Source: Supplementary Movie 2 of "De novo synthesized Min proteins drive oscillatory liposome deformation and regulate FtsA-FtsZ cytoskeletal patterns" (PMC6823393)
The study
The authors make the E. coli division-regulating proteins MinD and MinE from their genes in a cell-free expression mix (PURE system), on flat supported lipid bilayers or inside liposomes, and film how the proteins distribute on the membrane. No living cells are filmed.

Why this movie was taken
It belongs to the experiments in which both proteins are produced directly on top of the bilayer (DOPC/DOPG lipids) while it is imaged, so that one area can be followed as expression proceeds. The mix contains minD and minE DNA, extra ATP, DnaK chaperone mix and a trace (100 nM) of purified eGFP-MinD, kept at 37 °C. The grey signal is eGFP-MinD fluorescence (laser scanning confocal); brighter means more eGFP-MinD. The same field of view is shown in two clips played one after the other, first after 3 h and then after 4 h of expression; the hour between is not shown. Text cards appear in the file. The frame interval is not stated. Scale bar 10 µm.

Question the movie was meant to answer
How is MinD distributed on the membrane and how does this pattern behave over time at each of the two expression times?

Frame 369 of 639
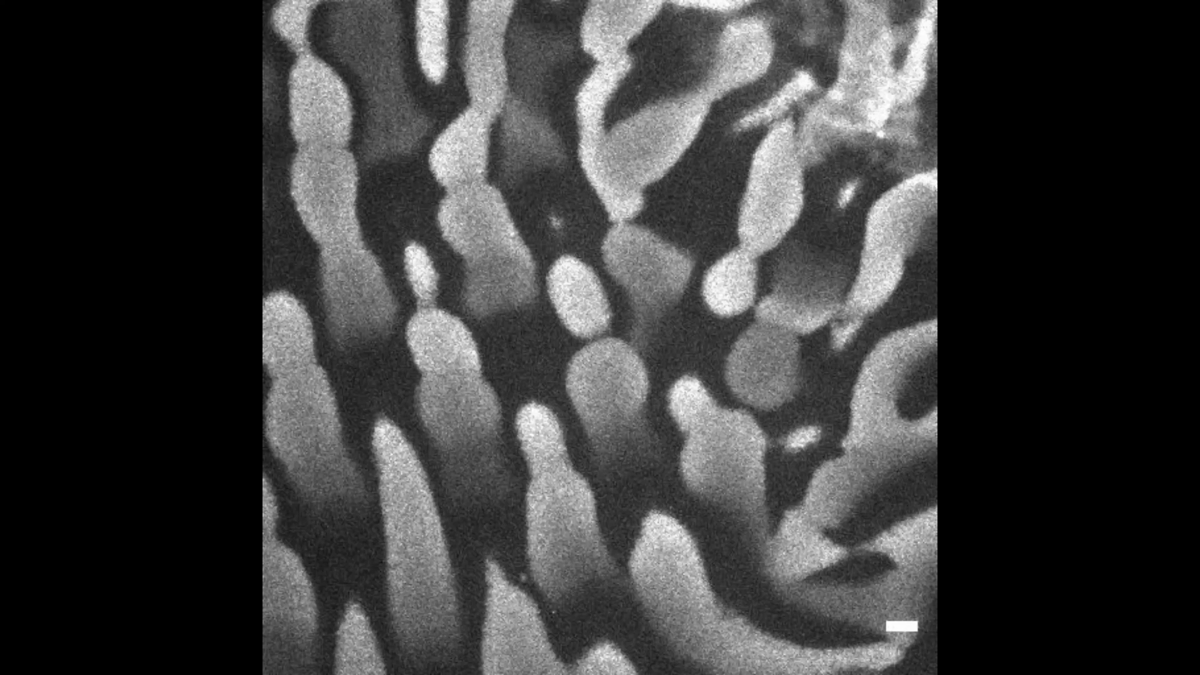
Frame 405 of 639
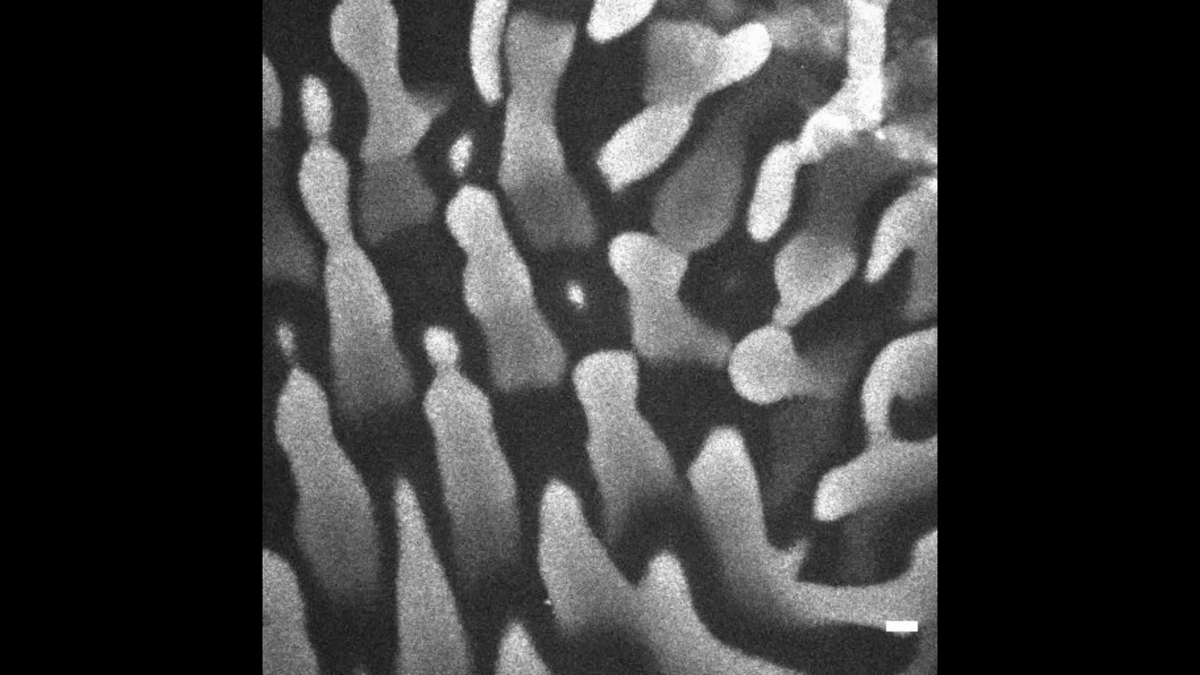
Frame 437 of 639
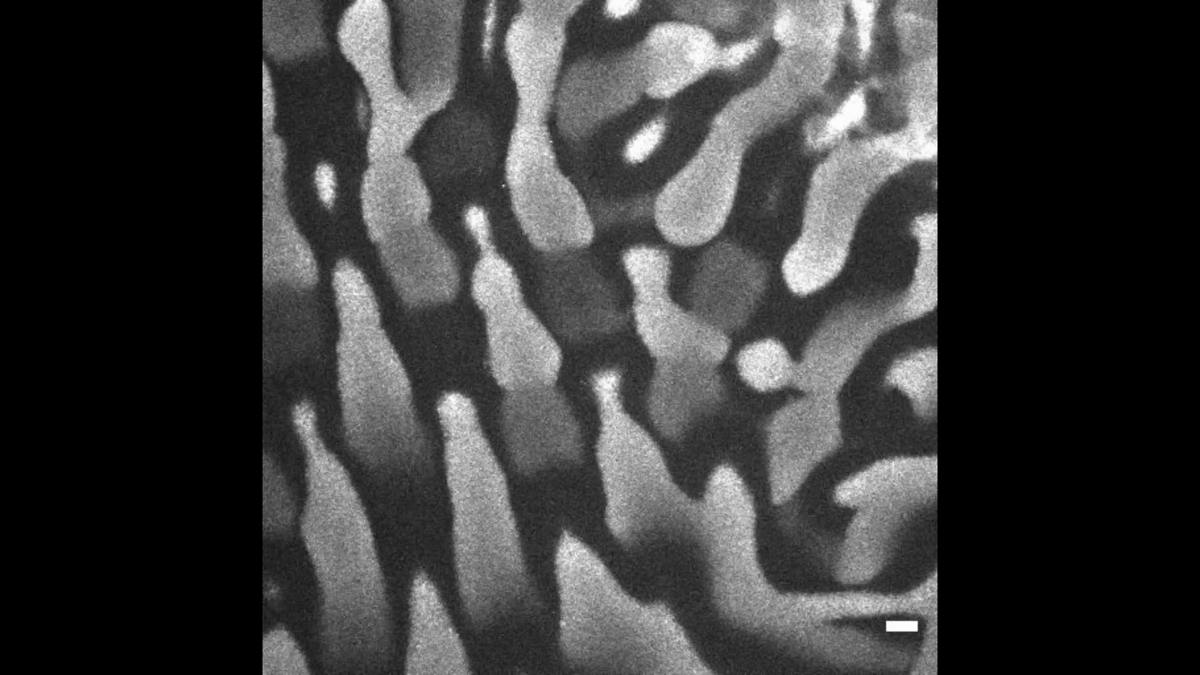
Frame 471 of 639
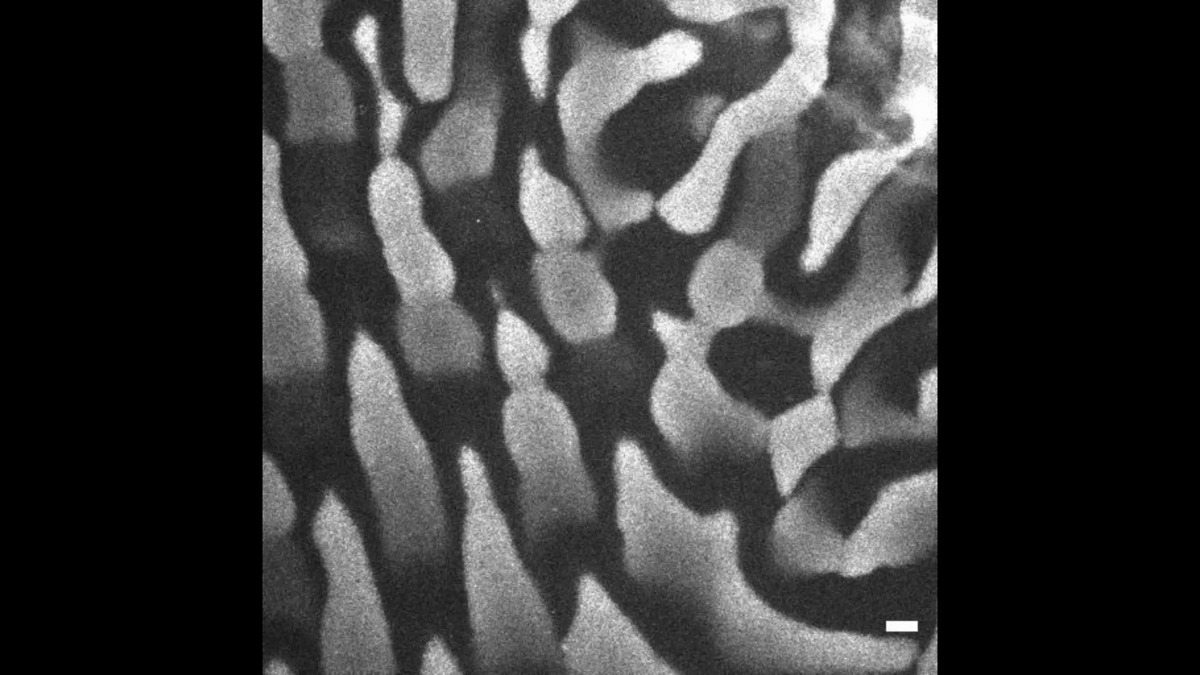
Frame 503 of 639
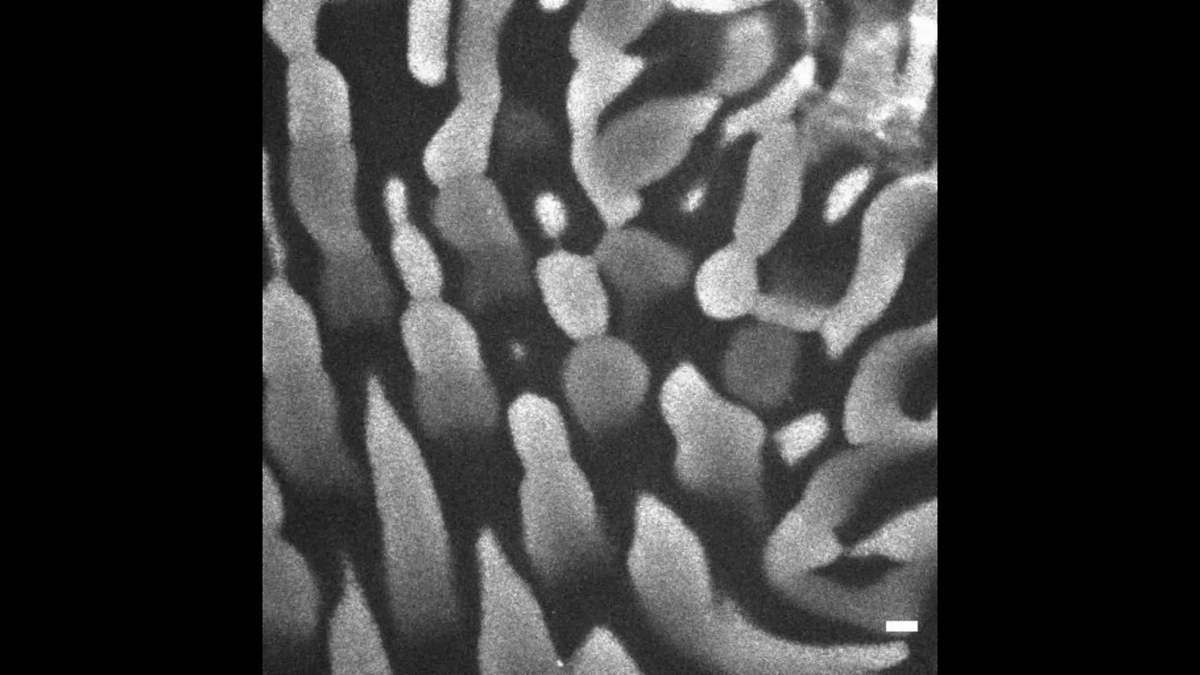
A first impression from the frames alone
MinD travels toward the irregular patch at 4 h, opposite to the lower fingers and to its own direction at 3 h. Seen: the finger nearest the patch starts as a leaf-shaped zone at its lower end (369-405), gains a dim extension toward the patch (405-437), then loses MinD from a tapered lower tip until an oval remains near the patch (456-511). The next cycle repeats this (511-584 filling, 602-639 loss), and the arm beside it does much the same. Lower fingers do the reverse, with sharp upper ends, diffuse lower ends and tips retreating away from the patch. At 3 h bands in the upper right sector moved in the lower fingers' direction. Inference: the field now holds counter-propagating MinD waves diverging from a source zone right of centre. That would be a more specific origin for standing-type patterns than a simple loss of direction. The notes describe stepwise progress but not this reversal.

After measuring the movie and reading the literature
Some late MinD zones reverse; most are mixed
After four hours the bacterial protein MinD no longer sweeps one way across the membrane: in the upper right about half of the separately oscillating zones now fill toward an irregular patch, others stay in step or run elsewhere, and a weak outward bias right of centre falls short of two clear wave trains spreading from one source.

What cannot be shown: the origin of the pattern. The hour of change was not filmed, one field is available, and the 4 h clip holds under two periods. The tests that could be run came out mixed.

MinD and MinE made on a flat membrane first form travelling bands, then a pattern the authors call standing. The first reader saw MinD in the upper right at 4 h fill toward an irregular patch, against its direction at 3 h and against the lower fingers, and proposed counter-propagating waves from a source zone.

I fitted the oscillation at every pixel; period is about 147 file frames in both clips. At 3 h opposing power is below 1% in the upper right and lower left. At 4 h the named fingers behave as described: the finger nearest the patch peaks 28 frames later toward it, its neighbour about 50, a right-hand arm 91, all stable in the clip, and all these lines ran down at 3 h. The six lower fingers kept their direction.

The sector is not uniform. In automatic zones at the middle threshold, 6 of 12 run toward the patch, 1 away, 2 obliquely, 3 are in phase; other thresholds give 3 of 7 and 7 of 19 toward. The arm above the nearest finger runs about 112 frames away. Net flux is 11% of absolute. The patch preference on ridges is matched by patch-free windows of Movie 3 in 37.5-38.5% of draws.

The source idea has partial support. Outward flux is strongest right of and below centre, 0.29 against at most 0.19 in Movie 3's standing clip, and above that point it turns from -0.60 at 3 h to +0.12. But most of it (+0.50) is the persisting downward train, one octant is inward, and the centre was chosen as the best of many. This is a weak diverging bias, not two trains.

The best account is a mostly standing, disordered pattern with residual local travel. Its travel index resembles purified-protein standing waves in Movie 3, where the travelling clip gives 0.80 with the same code. Falling ATP is the authors' untested hypothesis.

The source paper shows the change in Fig. 2d but no direction within zones; Supplementary Figs 6 and 7 add none. PMC8175580 describes irregular fronts, phase waves and coexistence of both wave types. What remains is that direction is lost unevenly within one field.

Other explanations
1) Waves diverging from a source zone right of centre (first reader). For: F1, F2, F6 run up or right and the lower fingers down; outward flux peaks at 0.29 right of and below centre, repeats, and is positive above that point (+0.12) where it was -0.60 at 3 h. Against: most of the outward flux is the old downward train below (+0.50); the octant facing left-up is inward (-0.24); other tested centres nearer the middle give only 0.08-0.12; F3 runs the other way; the centre was the best of 289 tried and Movie 3 is a single comparison. A weak diverging bias is real in this clip; coherent counter-propagating trains are not shown. ~22%.
2) The patch itself draws or absorbs waves. For: more zones point toward it than away in 2 of 3 near-patch segmentations (5:0 and 5:2, but 0:2 in the third). Against: virtual targets elsewhere score nearly as high, Movie 3 windows match it, F1 turns back at the patch end. ~6%.
3) Artefact of damaged frames, drift or unwrapping. Damaged frames removed; lags agree between parts and under path jitter for F1, F2, F3, F6. ~2%.
4) Bulk flow turning the whole sector: F3, F4 and F5 do not follow it. Not tested by any flow measurement; below 1%.

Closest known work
Nearest: PMC8175580 (opened): purified MinDE in flat chambers of set height; 'standing wave chaos' with incoherent fronts of irregular shape and nonuniform velocity, phase waves that only look like propagation, simulated coexistence of standing and travelling waves. Same: irregular local directions and coexistence. Differs: no expression, no one-field before/after direction. Left as new: only the uneven loss of direction within one field.
PMC8155659 (opened): standing waves on flat membranes with a stronger-binding MinD mutant, and travelling-to-standing change with concentration. Differs: mutant; direction inside zones not given in passages read.
PMC9177070 (opened): travelling/standing mode selection in artificial cells. Differs: closed droplets.
PMC9883515 (opened): wave direction set by bulk flow. Differs: imposed flow, whole-pattern direction.

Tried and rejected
First segmentation merged most of the upper right; replaced by ridge skeletons and then by watershed zones at three thresholds. Zone counts vary with threshold and near-patch result flips sign at the coarsest one (0 toward, 2 away of 3). Lower-left lags from the zone method (medians 199-419 deg) come from merged long fingers and are used for sign only. Sector-averaged phase direction is contaminated by nodal lines. Wavelengths printed in a check are in reduced pixels, not um. Movie 3's standing period hit the search limit (258); 300 gave the same ridge result, but a check used 258 only. Ridges at 3 h are not natural axes, so only 3 h flux and line lags are used. My earlier verdict that the source idea had no support was too strong: checks went partly against it.

